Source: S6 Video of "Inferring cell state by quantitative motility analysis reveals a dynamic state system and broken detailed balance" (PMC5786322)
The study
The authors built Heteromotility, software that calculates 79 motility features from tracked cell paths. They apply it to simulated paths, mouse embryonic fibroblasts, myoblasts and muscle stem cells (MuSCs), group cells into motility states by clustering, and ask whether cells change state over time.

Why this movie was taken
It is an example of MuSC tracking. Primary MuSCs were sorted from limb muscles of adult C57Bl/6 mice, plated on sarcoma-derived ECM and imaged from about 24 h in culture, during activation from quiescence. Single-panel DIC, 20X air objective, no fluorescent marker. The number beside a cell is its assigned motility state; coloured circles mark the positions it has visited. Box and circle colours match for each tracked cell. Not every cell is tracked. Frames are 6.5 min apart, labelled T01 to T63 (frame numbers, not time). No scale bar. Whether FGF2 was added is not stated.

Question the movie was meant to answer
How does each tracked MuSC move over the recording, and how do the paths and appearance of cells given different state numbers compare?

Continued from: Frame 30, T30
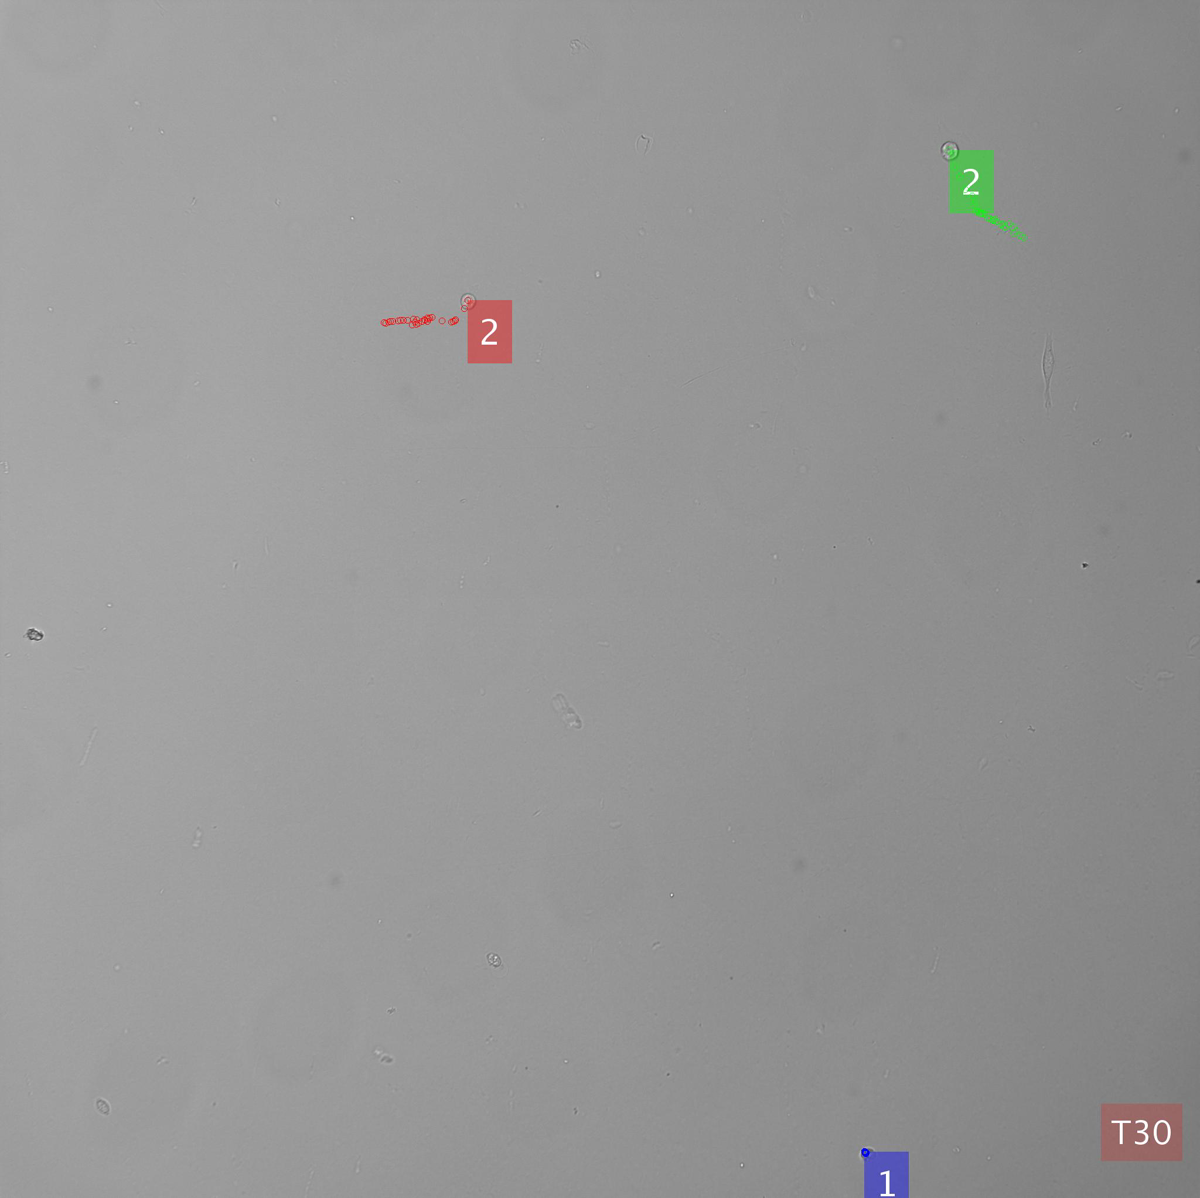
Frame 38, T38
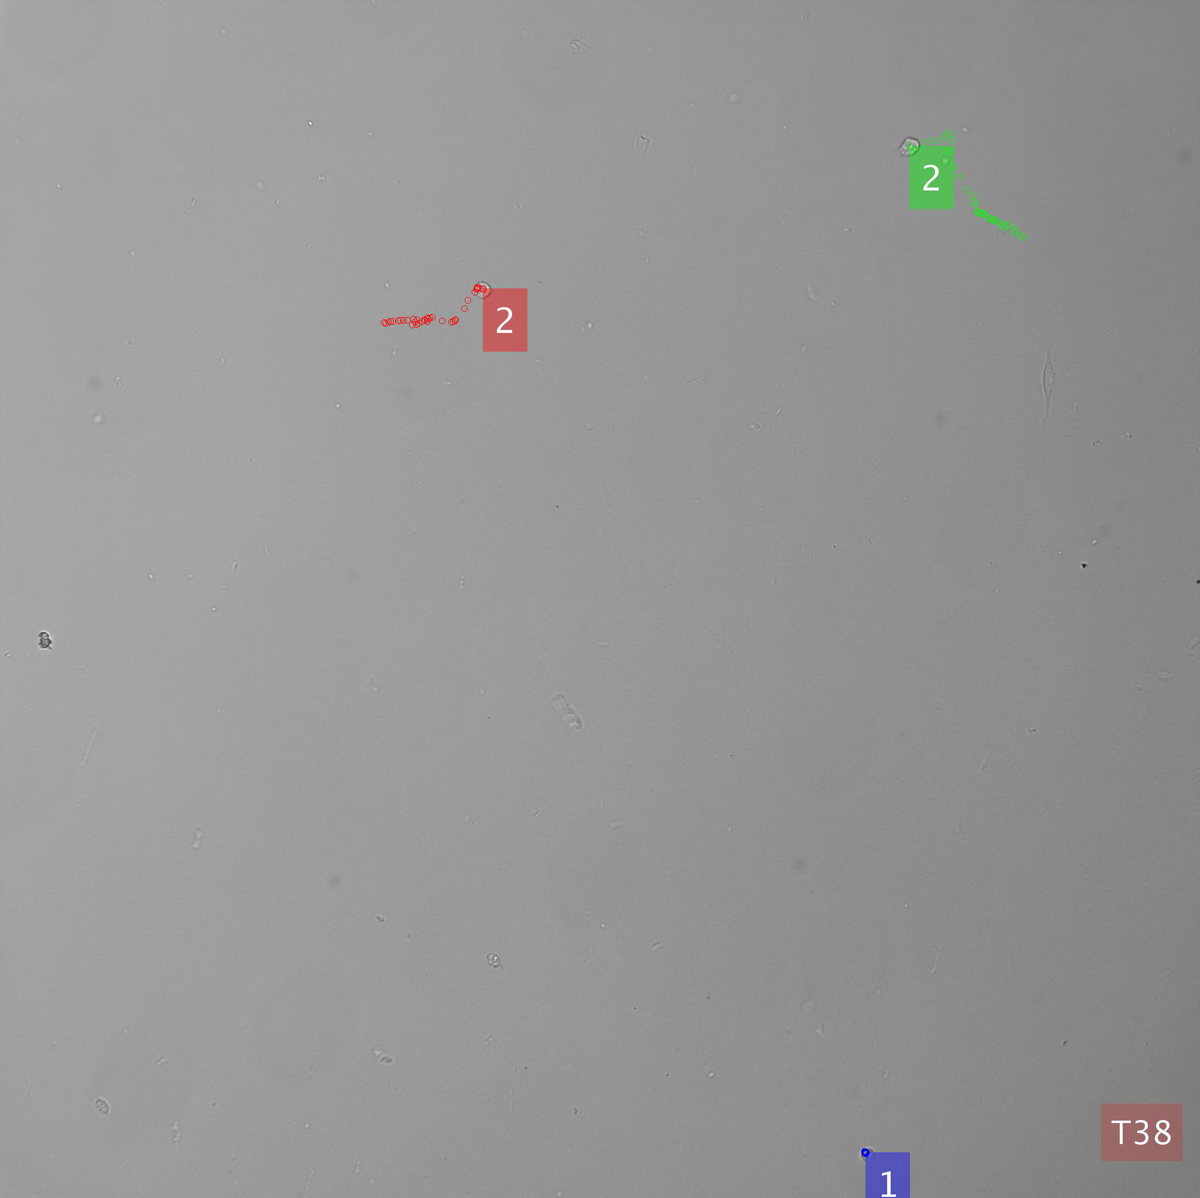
The two state 2 cells now separate in behaviour, though both began this 52 minutes round. The formerly long bipolar cell slows near T33, turns sharply and then accelerates, travelling about two body diameters by T38. At T34, before most of this movement, a fine process reaches out in the new direction, and the body then follows that line. Its sphere becomes a broader oval by T35 and then an angular body, without dividing. That makes mitotic rounding less likely: a new process and adhesions on another side probably let a compact cell steer without first restoring a long spindle.

The shorter cell finishes its diagonal advance by about T33, then nearly stops, edging only slightly farther by T38. It stays smooth and round and shows no leading process, so it may lack a stable front, be weakly attached or be preparing to divide.

The untracked spindle shifts modestly along its long axis, with both ends moving the same way, consistent with coordinated front extension and rear retraction.

The state 1 cell remains in place and undivided after about 241 minutes.

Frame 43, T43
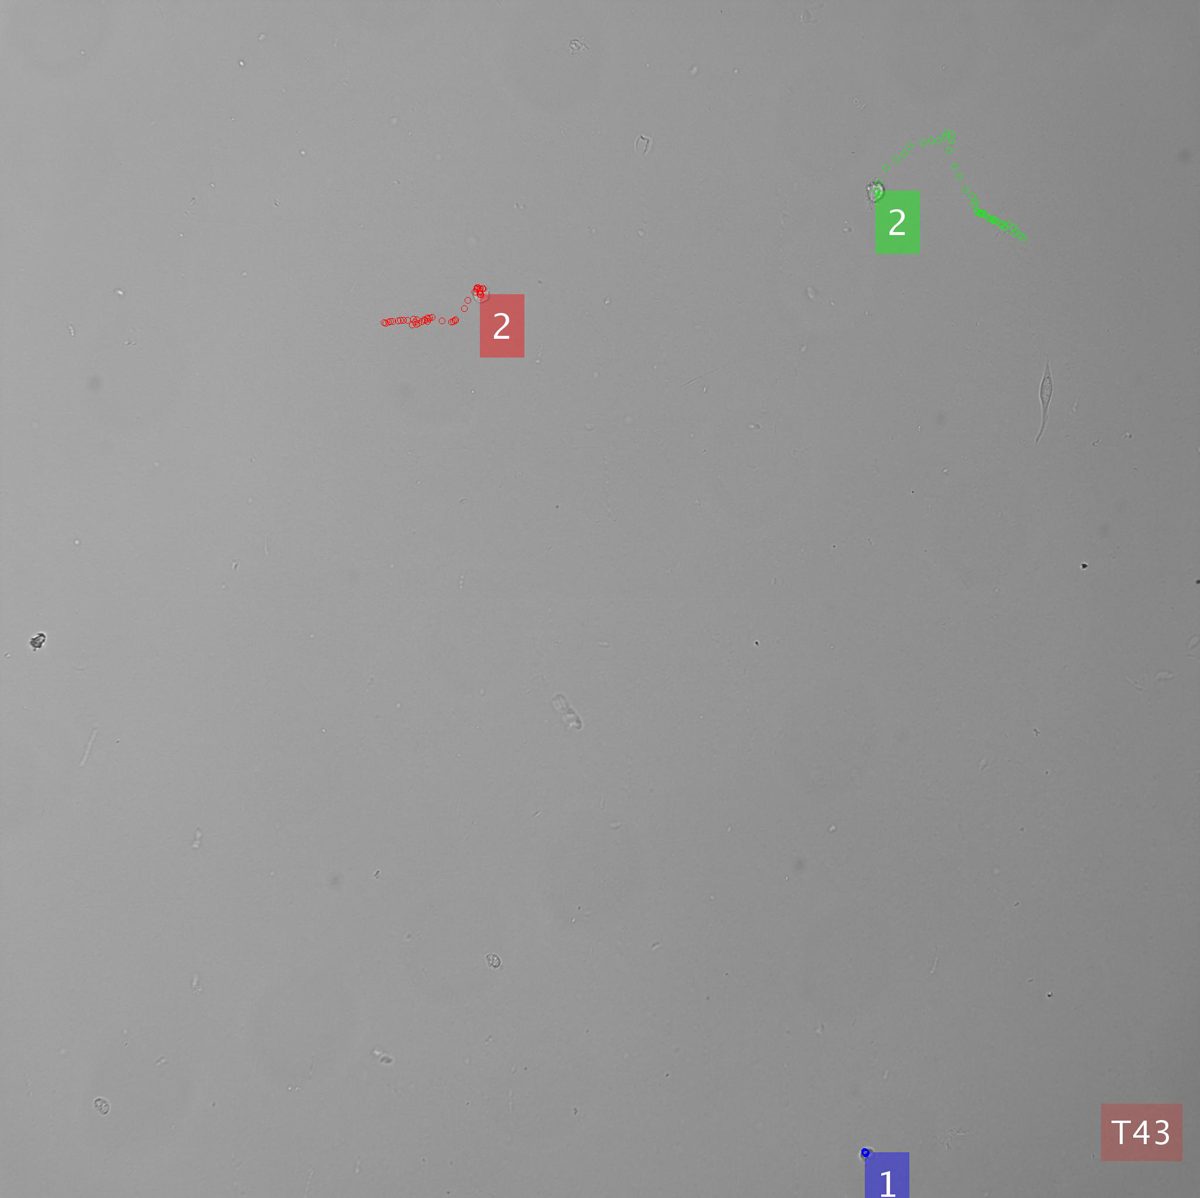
The formerly long bipolar state 2 cell keeps crawling without rebuilding its spindle, so its compact form is now a sustained way of moving rather than a brief stop between spindle phases. Over about 33 minutes it covers roughly three body diameters, fastest around T41 to T42, and bends its path gradually instead of reversing. Its small body stays angular, and faint, fine processes reach ahead of it at T40 and T42, so it probably renews its front with short-lived protrusions that shift the direction a little at a time. In other work, rounded myoblasts and satellite cells also move by membrane blebs (PMC8523994); blebs could contribute but would be hard to resolve here. Continued travel without division further weakens mitotic rounding.

The shorter state 2 cell stays round and only edges back by a fraction of its diameter. It has been round for about 85 minutes without dividing, so weak adhesion or lack of a stable front now seems likelier than ordinary mitosis.

The untracked spindle draws in one end and lengthens the opposite process, with its body following less far, as if the new front leads and the nucleus lags.

The state 1 cell has not moved or divided after about 273 minutes.

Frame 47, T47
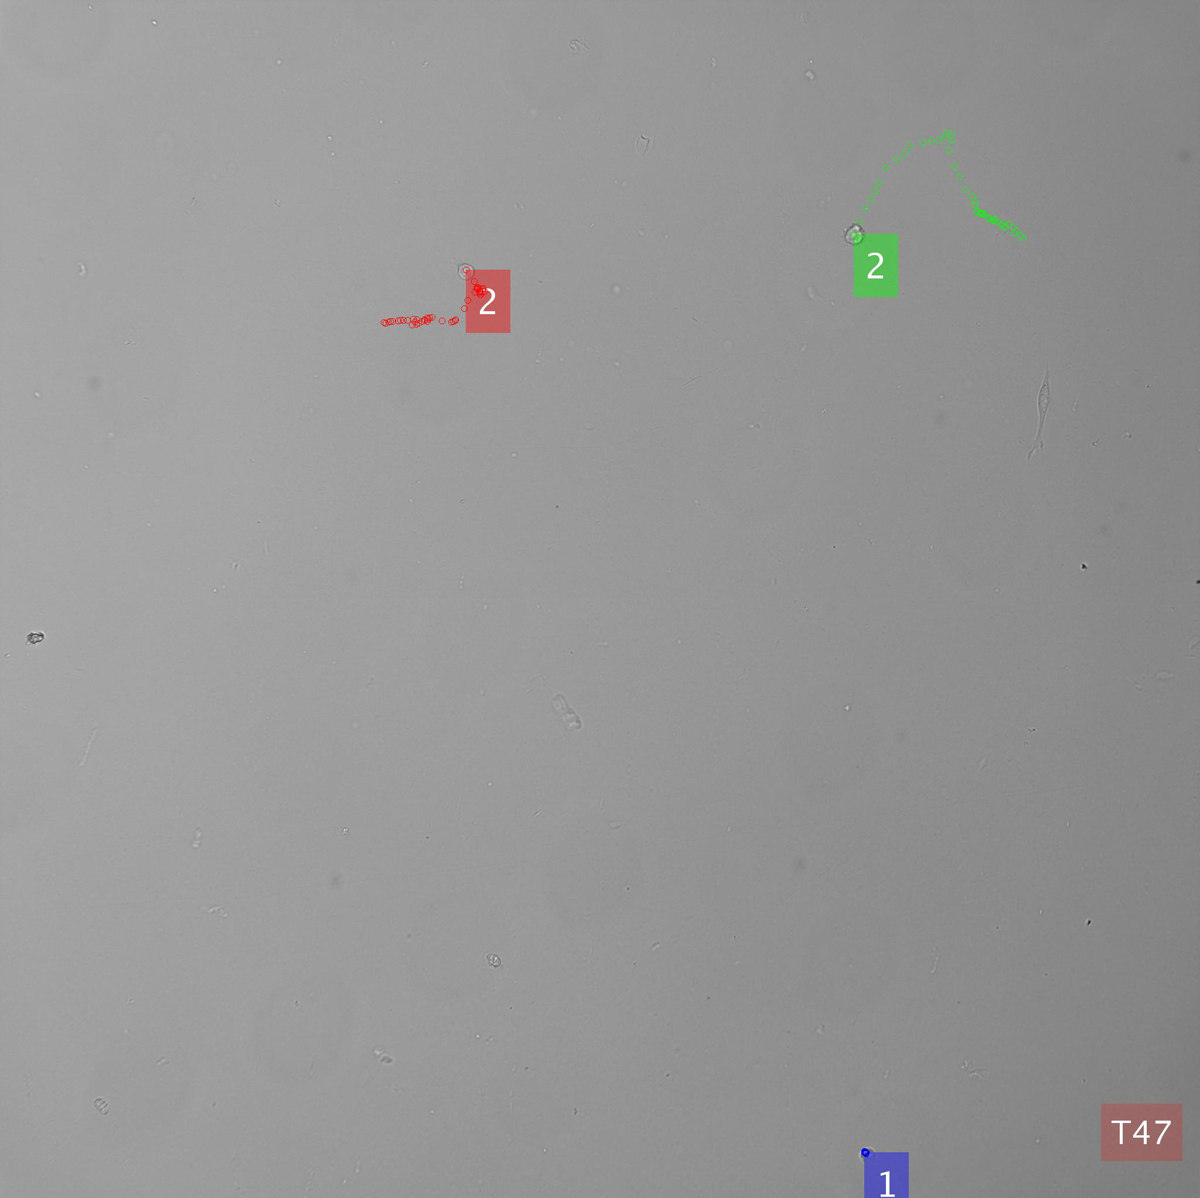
The shorter state 2 cell restarts migration without spreading first. It stays nearly in place until T45, when a fine process appears on one side; it then moves toward that side, covering roughly one and a half body diameters in about 13 minutes, with the process still ahead of a near-round body. The process probably marks a new front that gripped the matrix, so my earlier suggestion that it lacked a stable front may have described only a pause. Loose attachment is still possible, but stage drift is unlikely because the state 1 cell holds its place and the other state 2 cell travels a different way.

That formerly long cell persists along its gentle arc, covering over two diameters in 26 minutes and speeding up slightly, with fine processes again ahead of it at T44 and T46. Its polarity is therefore lasting longer than in its reversing spindle phase.

The untracked spindle extends its leading process further, and the tip now appears forked, probably as competing protrusions, while its body follows only a short way.

The state 1 cell remains immobile and undivided after about 299 minutes.

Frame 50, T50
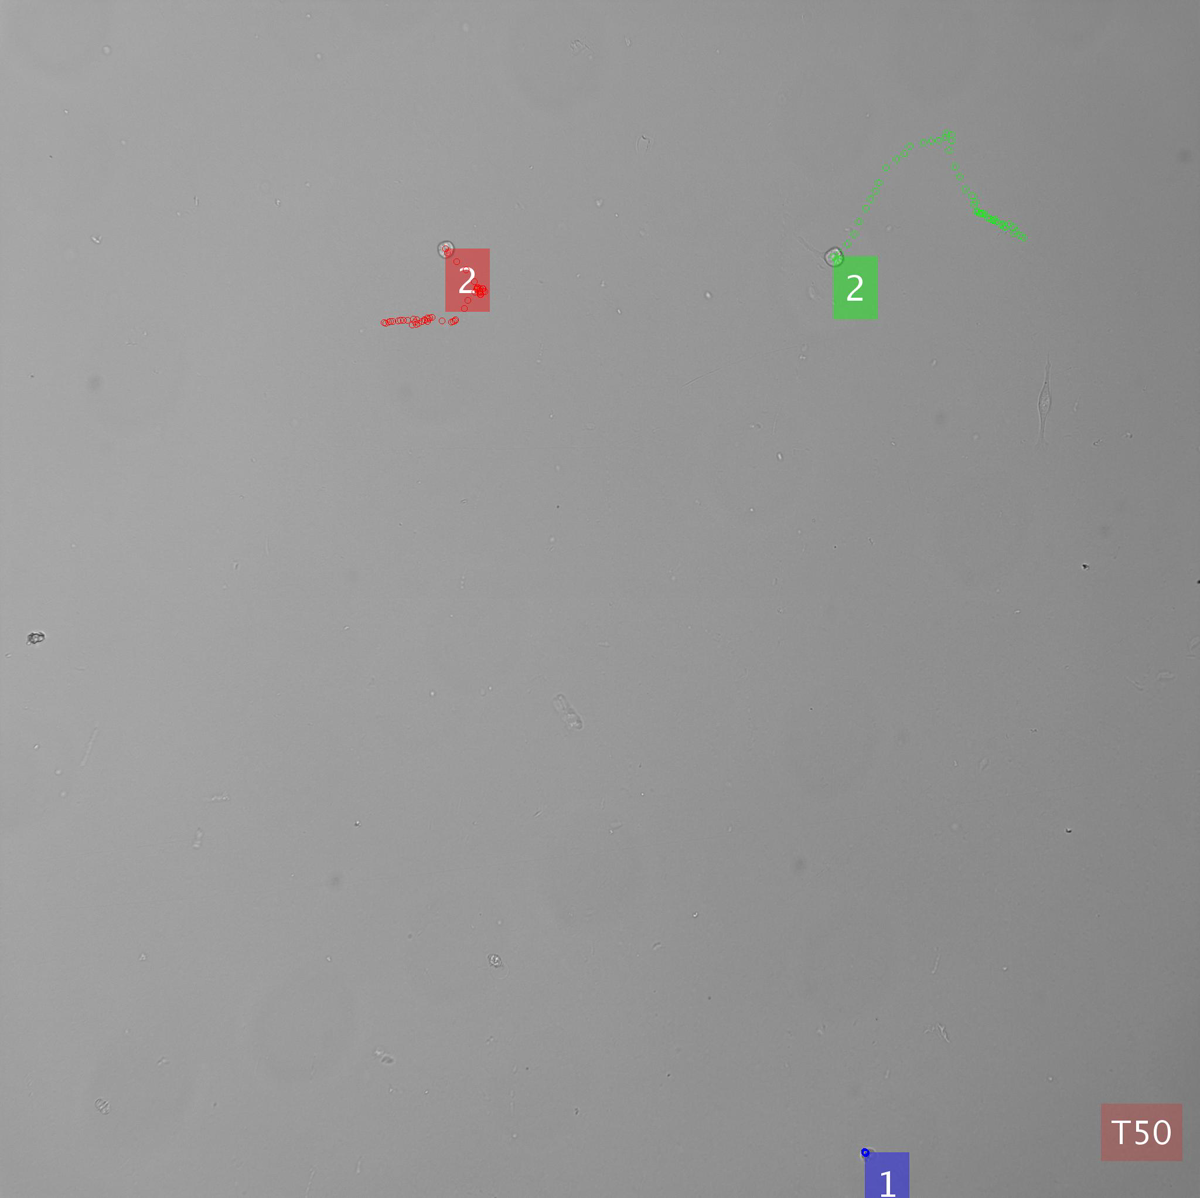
The two round state 2 cells keep their chosen fronts, each moving about one and a half body diameters in roughly 20 minutes. The shorter cell's restart is therefore a sustained run: it continues close to the line of its last turn, still round about 130 minutes after losing its spindle. A fine process is still visible on it at T48 but has gone by T50, when its outline is smooth and it slows. The other cell slows in the last step too, which may be a brief pause.

The formerly long cell has lost much of its angular outline, and by T50 a long, fine process reaches out to the side of its path. No such line crossed that ground in the frames before, so it is a new protrusion rather than a background fibre. It may be testing the matrix before a turn, since this cell extended a similar one before rounding at T30.

The untracked spindle withdraws its forked tip while its body edges toward that end and the opposite process lengthens. The fork probably failed to hold, and myosin tension drew it in.

The state 1 cell stays immobile and undivided after about 319 minutes.

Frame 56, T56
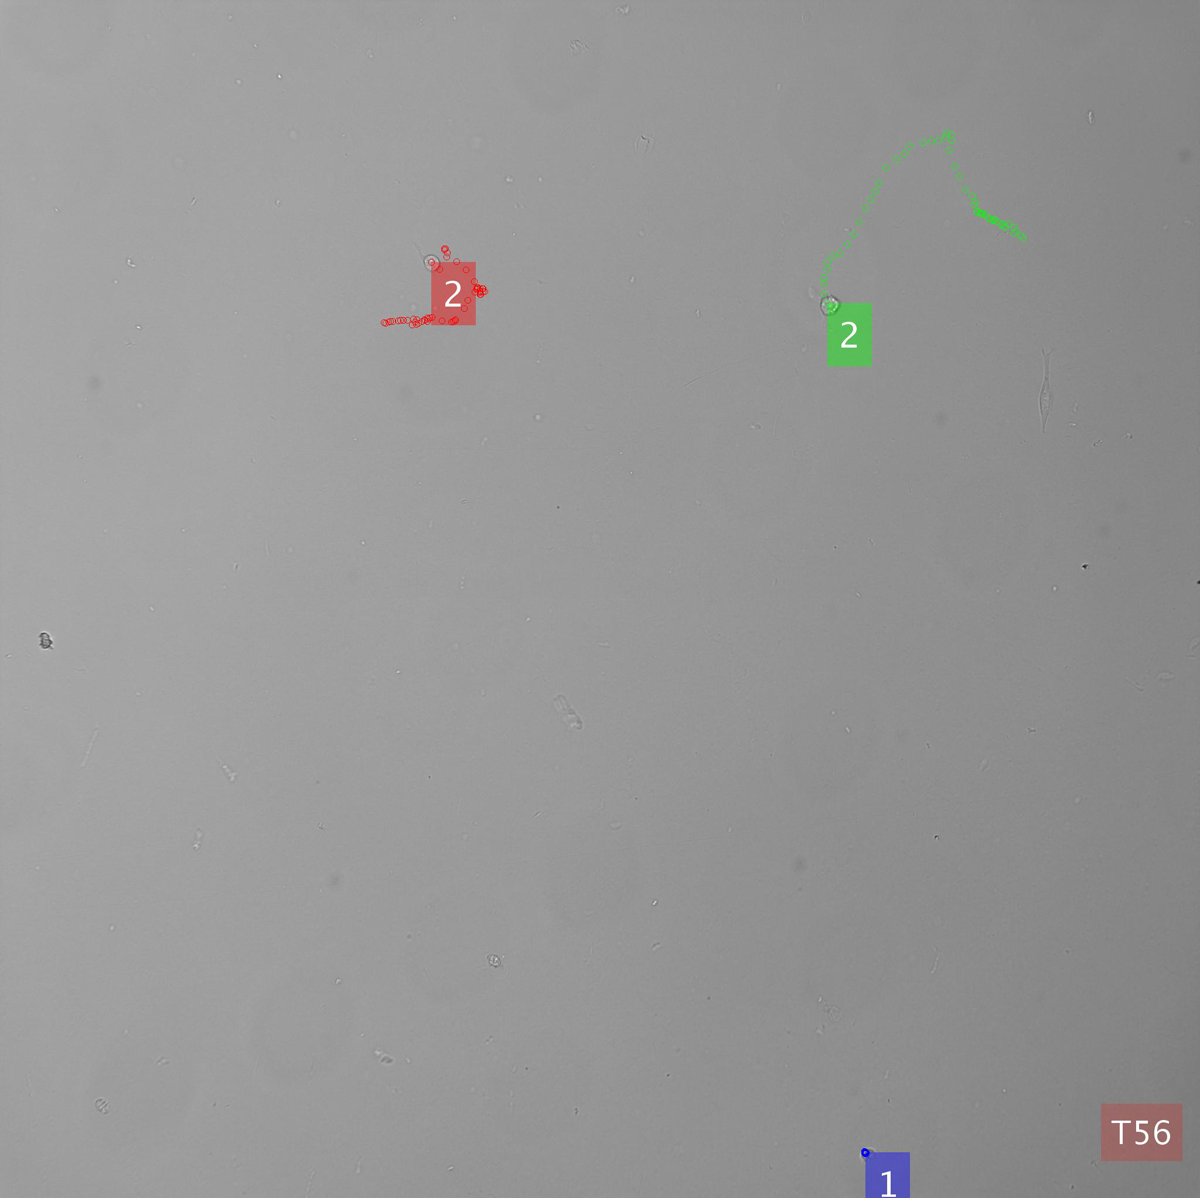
The formerly long state 2 cell keeps a working front while bending its path, covering roughly two and a half body diameters in 39 minutes without a stall. Its side process thickens at T51, when the body is drawn out toward it, and is gone by T52. The cell curves away from it, so the process did not lead the turn I suggested; perhaps it gripped briefly, failed and was withdrawn. Another process reaches ahead of the cell at T55 but is no longer visible at T56, so this cell keeps probing as it goes.

The shorter state 2 cell ends its run. It pauses until about T53, moves back about one diameter by T55, then turns again by T56. The second turn has a visible lead: at T55 a fine process already points in the new direction, and by T56 it is longer and the body has moved toward it. This is probably a new front, after nearly three hours mostly round and undivided.

The untracked spindle slides slightly along its axis, both ends shifting together, so front and rear remain coupled.

The state 1 cell remains immobile and undivided after about 358 minutes, which still cannot separate poor activation from death.

